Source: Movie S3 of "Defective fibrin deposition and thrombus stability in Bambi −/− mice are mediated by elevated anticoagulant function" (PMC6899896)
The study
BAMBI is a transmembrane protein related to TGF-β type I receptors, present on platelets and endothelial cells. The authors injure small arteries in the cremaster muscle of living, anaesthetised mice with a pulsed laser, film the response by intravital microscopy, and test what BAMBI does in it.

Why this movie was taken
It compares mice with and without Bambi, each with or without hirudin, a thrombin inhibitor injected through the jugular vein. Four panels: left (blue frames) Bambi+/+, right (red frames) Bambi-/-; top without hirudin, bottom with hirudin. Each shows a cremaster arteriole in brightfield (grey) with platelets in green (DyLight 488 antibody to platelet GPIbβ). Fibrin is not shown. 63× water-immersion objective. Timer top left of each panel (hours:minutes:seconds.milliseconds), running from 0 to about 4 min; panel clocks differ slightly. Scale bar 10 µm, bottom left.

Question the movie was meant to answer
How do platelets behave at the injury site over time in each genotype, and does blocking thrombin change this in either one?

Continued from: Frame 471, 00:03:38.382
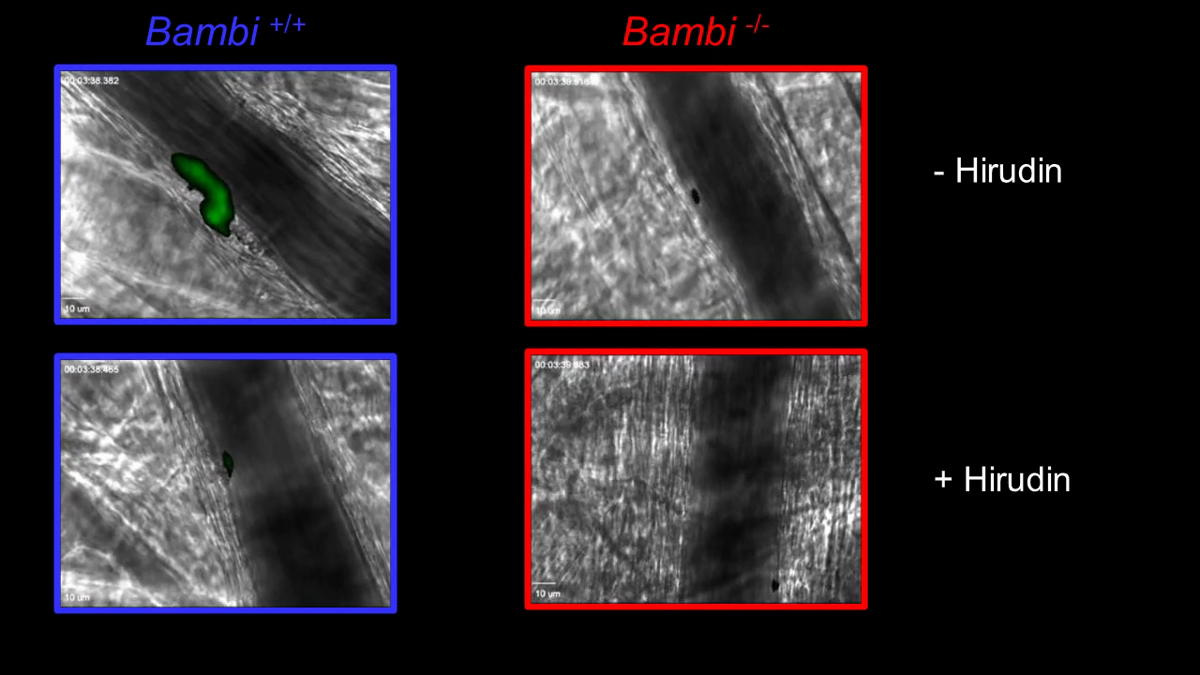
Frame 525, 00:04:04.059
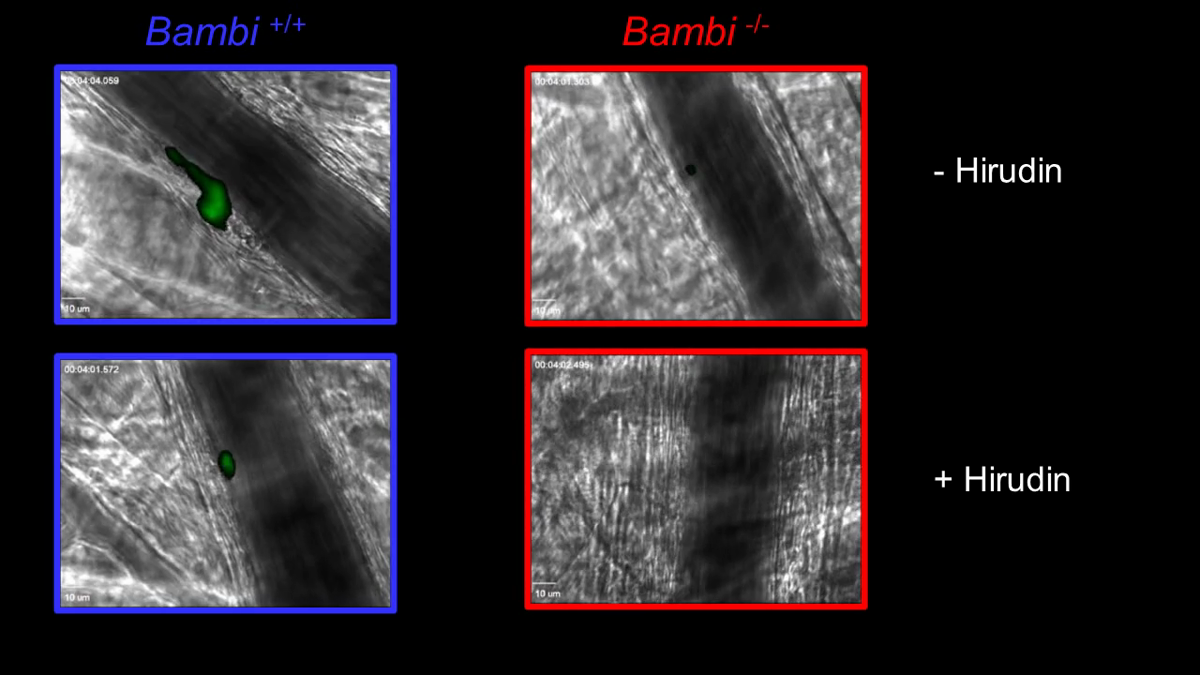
The recording ends with the untreated Bambi+/+ vessel still holding its thrombus, now stripped toward its core. The broad arm narrows to a thin, dim tail, mostly by 3:43, while the main mass stays on the injured wall. Platelets probably left the loosely held arm or were drawn into the core.

With hirudin, the small Bambi+/+ cluster grows into a dense, bright one by 3:41.3 and embolizes within the next 1.4 s, another full cycle more than three minutes after the probable injury. A dim remnant persists to about 3:54, is gone by 3:55, and a brighter cluster has formed by 4:01.6, its hold untested. The untreated Bambi-/- cluster is lost by about 3:44; a dim one appears elsewhere on the wall by about 4:01, so capture outlasts retention. The hirudin-treated knockout loses its speck and stays bare.

Over four minutes, hirudin is associated with repeated embolization in Bambi+/+, but adds no consistent defect to an already failing knockout. This fits BAMBI supporting thrombin-dependent stabilization, perhaps by limiting endothelial anticoagulant activity such as thrombomodulin. With one vessel per condition, injury differences or platelet defects remain possible.

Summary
Arterial haemostasis depends on injured endothelium capturing platelets, platelets recruiting one another, and thrombin-driven activation and fibrin securing the mass against flow. All four arterioles began without aggregates, and platelets started accumulating at about 20–30 s. Both untreated vessels formed thrombi, lost nearly everything by about 0:33, then rebuilt. From there they diverged. The Bambi+/+ thrombus consolidated by 1:00 and held its site to 4:04, while its tail and spur grew and retracted around a retained mass. The Bambi-/- thrombus lost about 85% of its platelet signal in one 1.4 s step at about 0:45, its remnant dwindled to specks by the mid-50s, and later captures stayed small.

With hirudin, Bambi+/+ platelets repeatedly captured, grew and broke away (by about 0:36, 0:49, 1:22, 1:39, 3:00, 3:15, 3:29 and 3:43), and a new cluster was present at the end. The Bambi-/- wall with hirudin was mostly bare, apart from brief early clusters and one large aggregate that vanished within about 1.4 s at 2:13–2:14. In these vessels, lasting retention, more than first capture, separated the untreated Bambi+/+ vessel from the others.

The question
The movie answers partly. Bambi+/+ platelets keep a thrombus without hirudin but repeatedly lose it with hirudin. Bambi-/- platelets fail to keep one either way. Both untreated thrombi are present at 0:40; by 1:40 and 2:38 only the Bambi+/+ one persists as a substantial mass, and it remains at 4:04. Hirudin therefore makes Bambi+/+ unstable but adds no clear loss of stability to the knockout, whose late aggregate shows growth remains possible. This fits BAMBI supporting thrombin-dependent stabilization; in the study's companion platelet-and-fibrin movie, the Bambi+/+ thrombus keeps a fibrin-bearing mass past 3 min while the Bambi-/- one shrinks to dim platelets without obvious fibrin. It cannot establish that: there is one vessel per condition, injuries may differ, an already failing knockout leaves little room for further loss, and fibrin, thrombin and the responsible cell type are not shown here.

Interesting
1. Thrombi all fail abruptly but leave different amounts behind. Hirudin-treated Bambi+/+ mounds and the late hirudin-treated Bambi-/- aggregate vanish almost completely within about 1.4 s, whereas the second untreated Bambi-/- thrombus tears away in one step and leaves a platelet streak that thins over about 10 s. The first may be failure at the wall, the second a break between platelets. Confidence: moderate for the pattern, low for the cause. Test with faster volumetric imaging plus fibrin and P-selectin labels across many injuries.

2. The hirudin-treated Bambi+/+ wall restarts thrombi for over three minutes, sometimes as two lobes. Discrete, durable adhesive patches could explain this, perhaps exposed collagen or von Willebrand factor. Confidence: high for recurrence, low for the molecule. Map attachment sites, label both ligands and block each in turn.

3. The untreated Bambi+/+ thrombus sits beside and partly over the granular wall, leaving much of it uncovered, while its tail extends away. Platelets may accumulate downstream of the most damaged endothelium, where flow carries agonists. Confidence: moderate for position, low for cause. Track red-cell direction and image endothelial calcium and thrombin activity.

